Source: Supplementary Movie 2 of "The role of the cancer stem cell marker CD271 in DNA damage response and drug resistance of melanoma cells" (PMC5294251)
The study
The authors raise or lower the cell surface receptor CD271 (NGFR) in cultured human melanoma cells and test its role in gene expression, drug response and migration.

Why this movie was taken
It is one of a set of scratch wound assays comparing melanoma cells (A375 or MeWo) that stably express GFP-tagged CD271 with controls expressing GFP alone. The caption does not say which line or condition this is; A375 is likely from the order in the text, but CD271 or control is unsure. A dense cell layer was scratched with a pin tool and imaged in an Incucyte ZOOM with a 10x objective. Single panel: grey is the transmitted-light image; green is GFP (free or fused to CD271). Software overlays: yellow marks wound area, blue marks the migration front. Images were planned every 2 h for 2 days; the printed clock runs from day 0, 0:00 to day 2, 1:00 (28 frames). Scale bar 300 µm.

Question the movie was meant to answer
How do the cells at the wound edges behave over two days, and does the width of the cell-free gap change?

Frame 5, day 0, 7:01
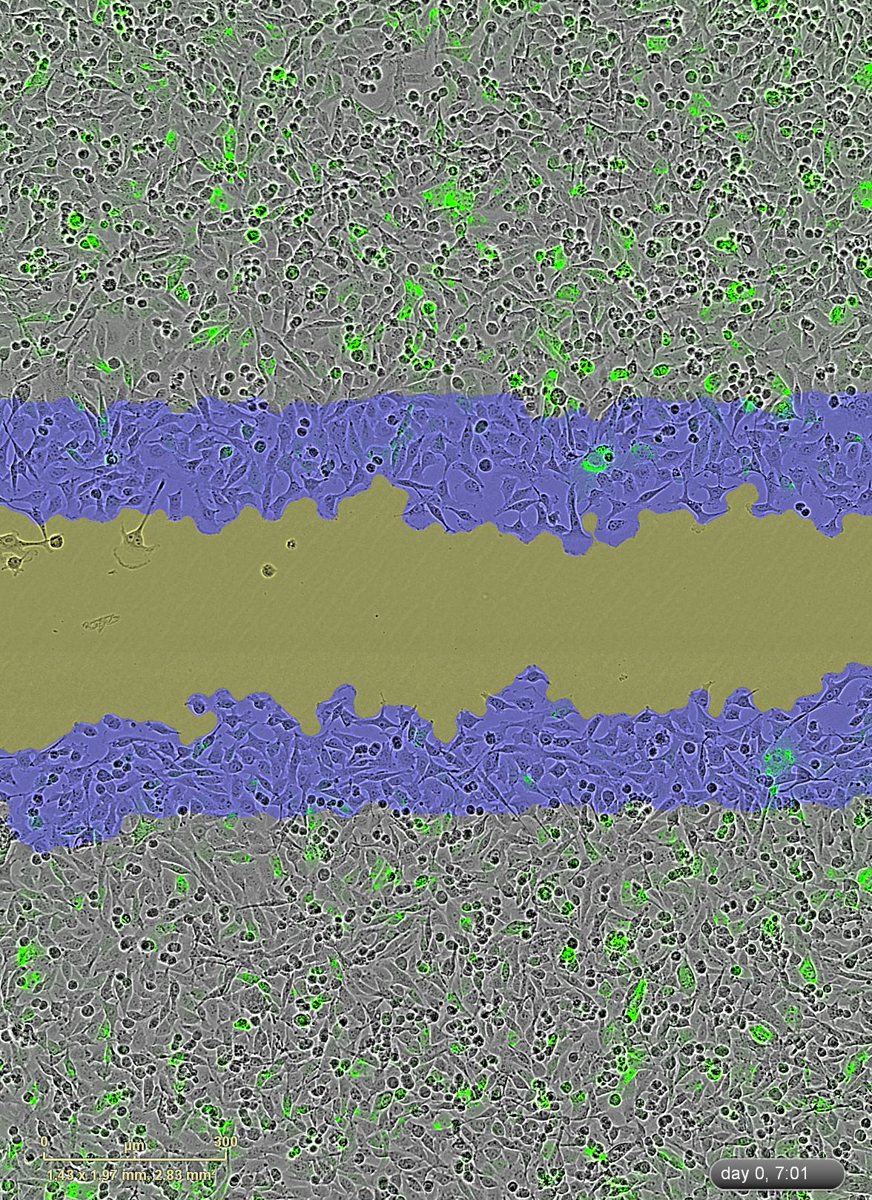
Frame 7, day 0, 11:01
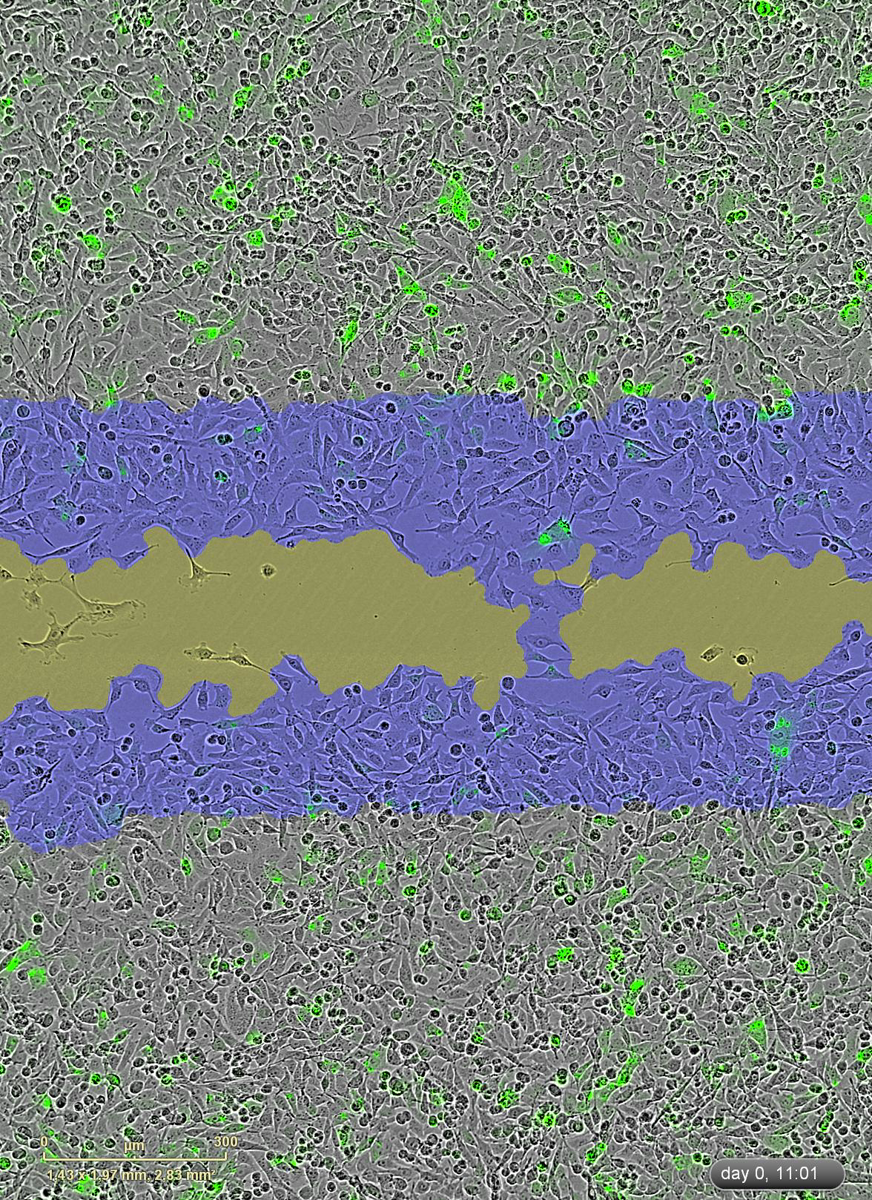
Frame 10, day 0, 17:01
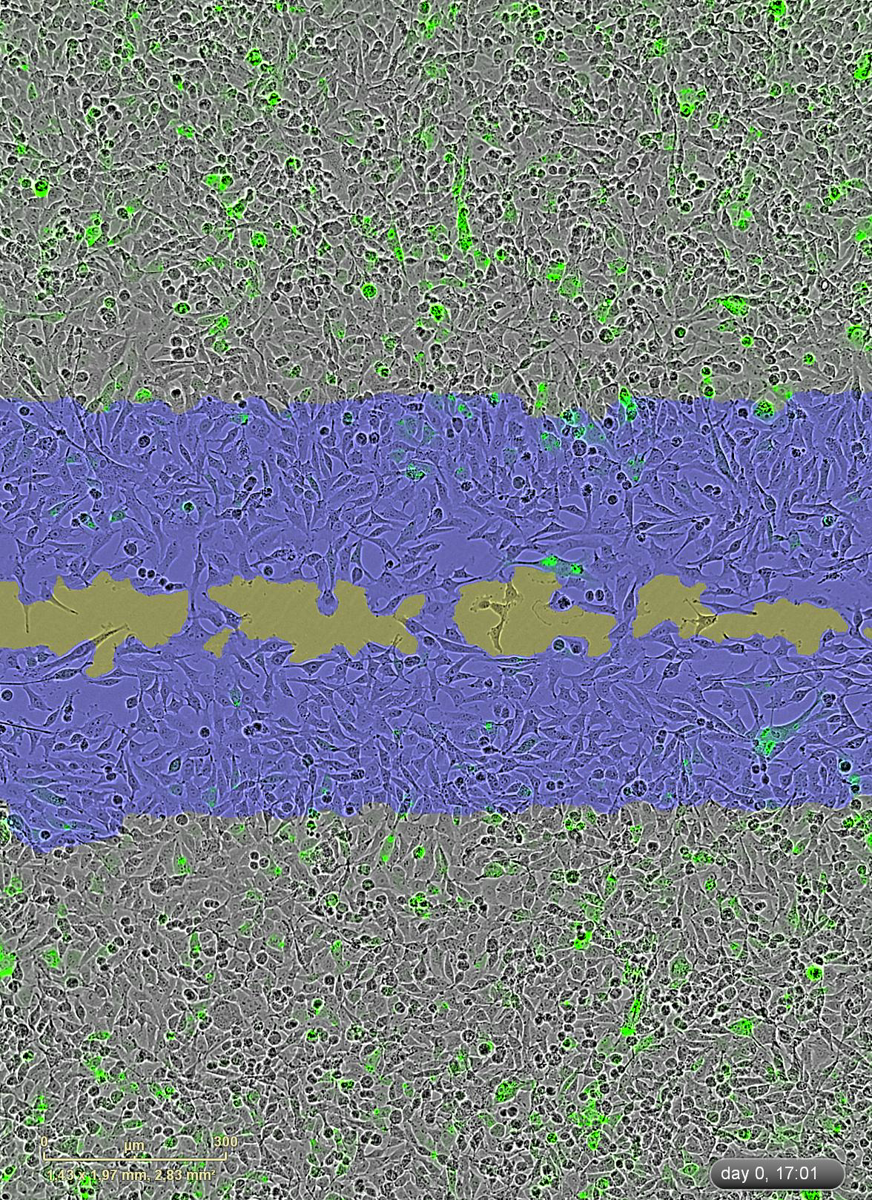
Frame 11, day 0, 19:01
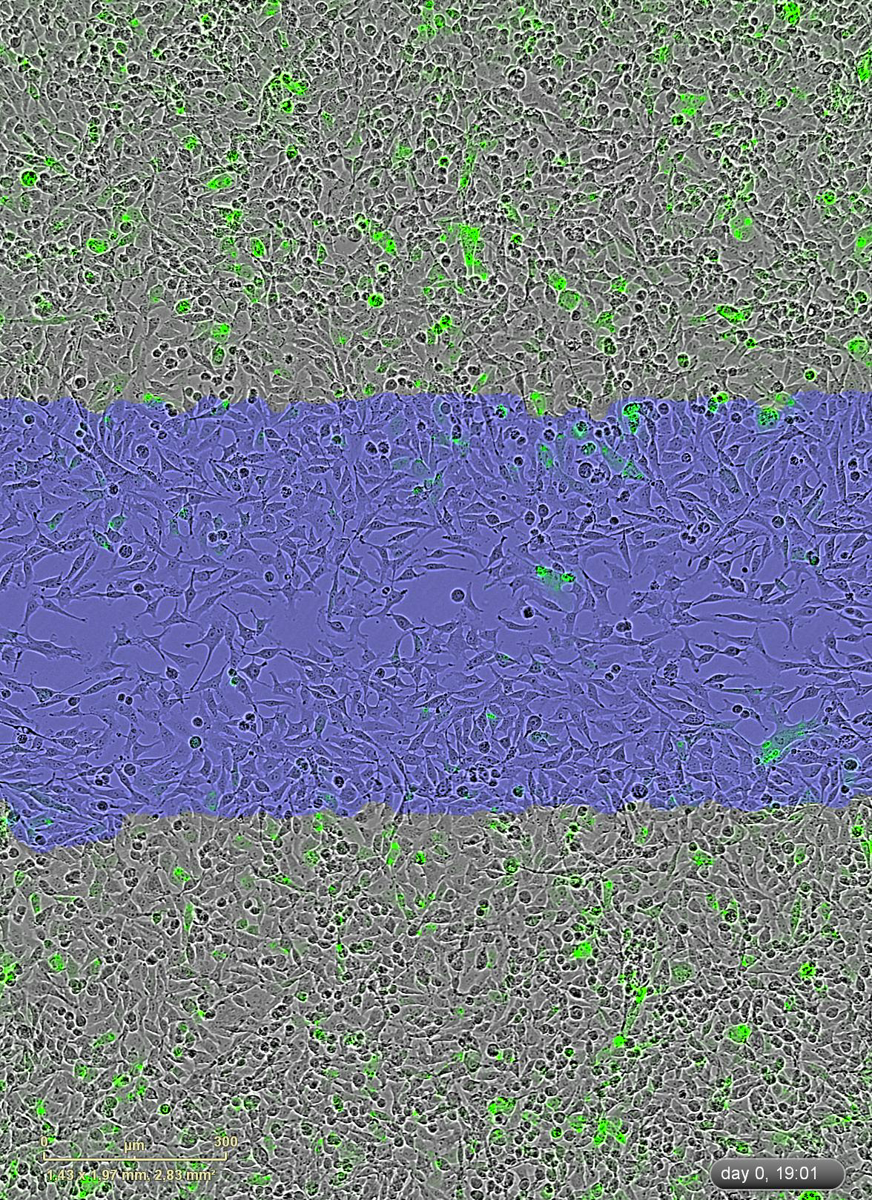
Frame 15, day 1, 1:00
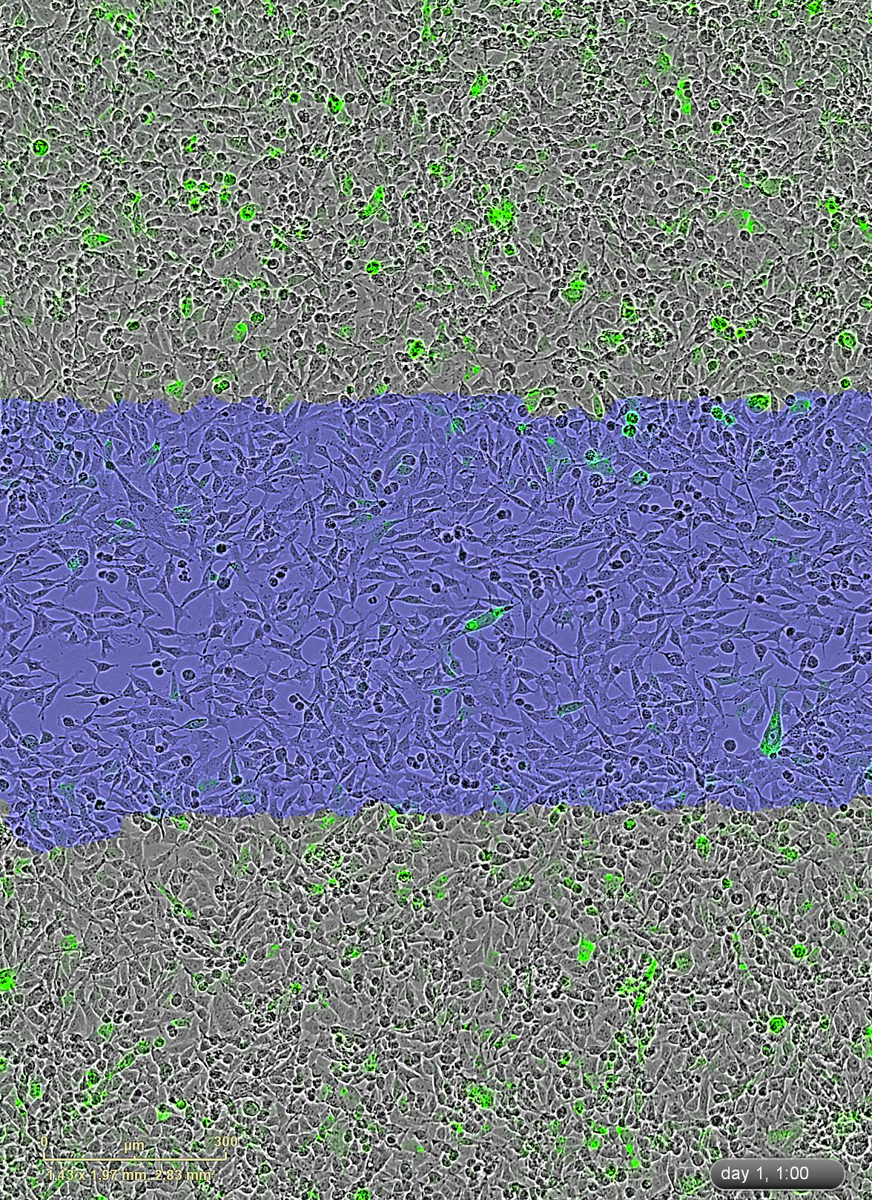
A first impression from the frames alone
GFP-bright cells seem scarce among the cells that fill the wound and remain along the old margin. Seen: both dense sheets hold many scattered GFP-bright cells, but after closure the former gap contains only a few strong ones (mainly the midline cell and the one opposite). In the close-ups, other GFP-positive cells stay within a short distance of the original upper margin. Inference: high expressers may enter the wound less often than their GFP-low neighbours, so cells could sort by expression during closure. This would be striking if the movie is the CD271 line, because faster closure of the whole line would then not come from its brightest cells. Alternatives are overlay dimming of GFP inside the migration mask, too few bright cells at the starting edge, or GFP-high cells being generally unhealthy. The notes say only that the overlay prevents comparison.

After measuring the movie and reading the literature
Bright GFP cells scarce in healed scratch
Melanoma cells filling a scratch look less green than the sheet behind them, even after correcting for the coloured overlay, but two GFP-only control movies show the same deficit, so it cannot be credited to the CD271 receptor.

What could not be tested comes first: without raw fluorescence and a second even label, dimming of cells that spread into the gap cannot be told from a true lag of bright cells.

The scratch fills with cells that look less green than the sheets. The blue overlay accounts for part of this. In Movies 5 and 6 smooth background crosses the mask boundary and keeps about 73% of its green. After correction, bright area per cell-covered area in the wound is 0.37-0.57 of that in the sheet within 150 um of the edge, with intervals below 1 in 4 of 5 frames and touching 1 in the other. The overlay would have to keep only about 40% to explain frames 7-20. The starting edge was not short of bright cells.

The observation is narrower than written. The first 100 um shows no resolved deficit in any of 5 frames, and the lower half none either; at frame 28 the lower half leans the other way. Lingering at the old margin is seen only on the upper side and is gone by frame 28. The main shortage is deep in the gap, and rests on 22-39 bright objects in one field.

Fig 5a makes Movie 2 very probably A375 with CD271-GFP and Movie 1 its GFP control. If high CD271 held cells back, controls should lack the deficit. They do not: 2 of 2 GFP-only movies are depleted in 5 of 5 frames (0.36-0.63 and 0.06-0.15), while the other CD271 movie is not resolved from 1 in any frame. The first reader's refuting condition is met for the CD271 version.

What is left is less green in the wound in 3 of 4 GFP movies. Spreading may explain much: Movie 3's sheet brightens as it compacts while wound cells look almost grey, and rounded cells alone show little deficit in the main movie at frames 11 and 15. Against that, rounded cells are as depleted as others by frames 20 and 28, and 4 of 5 cells followed across the edge brightened, the exception being the only one in the main movie. Uneven display contributes in Movies 1 and 4.

The paper plots wound width only; its pictures show the pattern without comment. The nearest opened paper, PMC5719420, reports that the highest CD271 expressers adhere poorly, which cannot explain GFP-only lines. I found no report of this pattern. Its value is a caution: green brightness in these movies does not show which cells close the wound.

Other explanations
1) CD271-dependent lag: about 5%. For: this movie is very likely A375 CD271-GFP; strong CD271 overexpression can make melanoma cells round up and detach (PMC5719420). Against: deficit in 2 of 2 GFP-only movies, and none resolved in the other CD271 movie (0 of 5 frames).
2) Chance or unequal sides in one field: about 15% for the main movie taken alone. For: only 22-39 bright wound objects; lower half unresolved in 5 of 5 frames. Against: 4 of 5 frames exclude 1 overall; Movie 1 matches on both sides early.
3) Overlay alone: very unlikely. Measured factor 0.73; about 0.4 needed. Caveat: bright-cell range extrapolated.
4) Few bright cells at the starting edge: against, 3.6% versus 2.6%. But choosing the nearby sheet as reference weakens the deficit and removes it in Movie 4.
5) Uneven green field: contributes in Movie 1 (middle third 19.1% against 29-32%) and Movie 4 (4.6% against 7-10%), not visible in the main movie (2.2, 2.5, 3.0%).
6) Bright cells rounded or unhealthy: partial. Bright pixels lie near rounded cells more than area predicts (0.23-0.42 against 0.05-0.15), yet the early deficit is larger among non-rounded cells.

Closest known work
Nearest opened: PMC5719420 (passages). Same: melanoma cells with the highest CD271 adhere poorly and divide less. Differs: not a wound-position measure and cannot explain GFP-only lines. PMC5574914 (passages): same A375 GFP/NGFR scratch assay and CD271 knock-down slowing closure; no position of GFP-bright cells in the passages read. PMC5294251 (source, passages): faster closure of whole populations. PMC13373201 (not opened, abstract): NGFR promotes invasion. Left as new: only the measured shortage of GFP-bright signal inside the wound in 3 of 4 movies, including both GFP-only lines; not found in searches 27-29, 34, 35, 39, which cover openly licensed titles and abstracts only.

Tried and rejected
Phase cell counting found only rounded cells, so used only for rounded-cell comparison. There, in the main movie, the 0-150 um wound strip was not clearly depleted at frames 11 and 15 (22.0% and 18.8% bright, against 18-24% and 20-22% in sheet); only the deeper strip was (3 of 26, 1 of 41). Covered area saturates near 0.99 and is not a cell count. Tracking: 0 of 14 long-tracked bright edge cells (main) and 0 of 55 (Movie 1) advanced over 100 um by frame 9, but the allowed step (46 um per frame) is near front speed, so fast cells may be lost; not used. Movie 4 looked depleted against the whole sheet but not against the nearby sheet; claim narrowed. Raw fluorescence is unavailable and display is clipped and compressed.

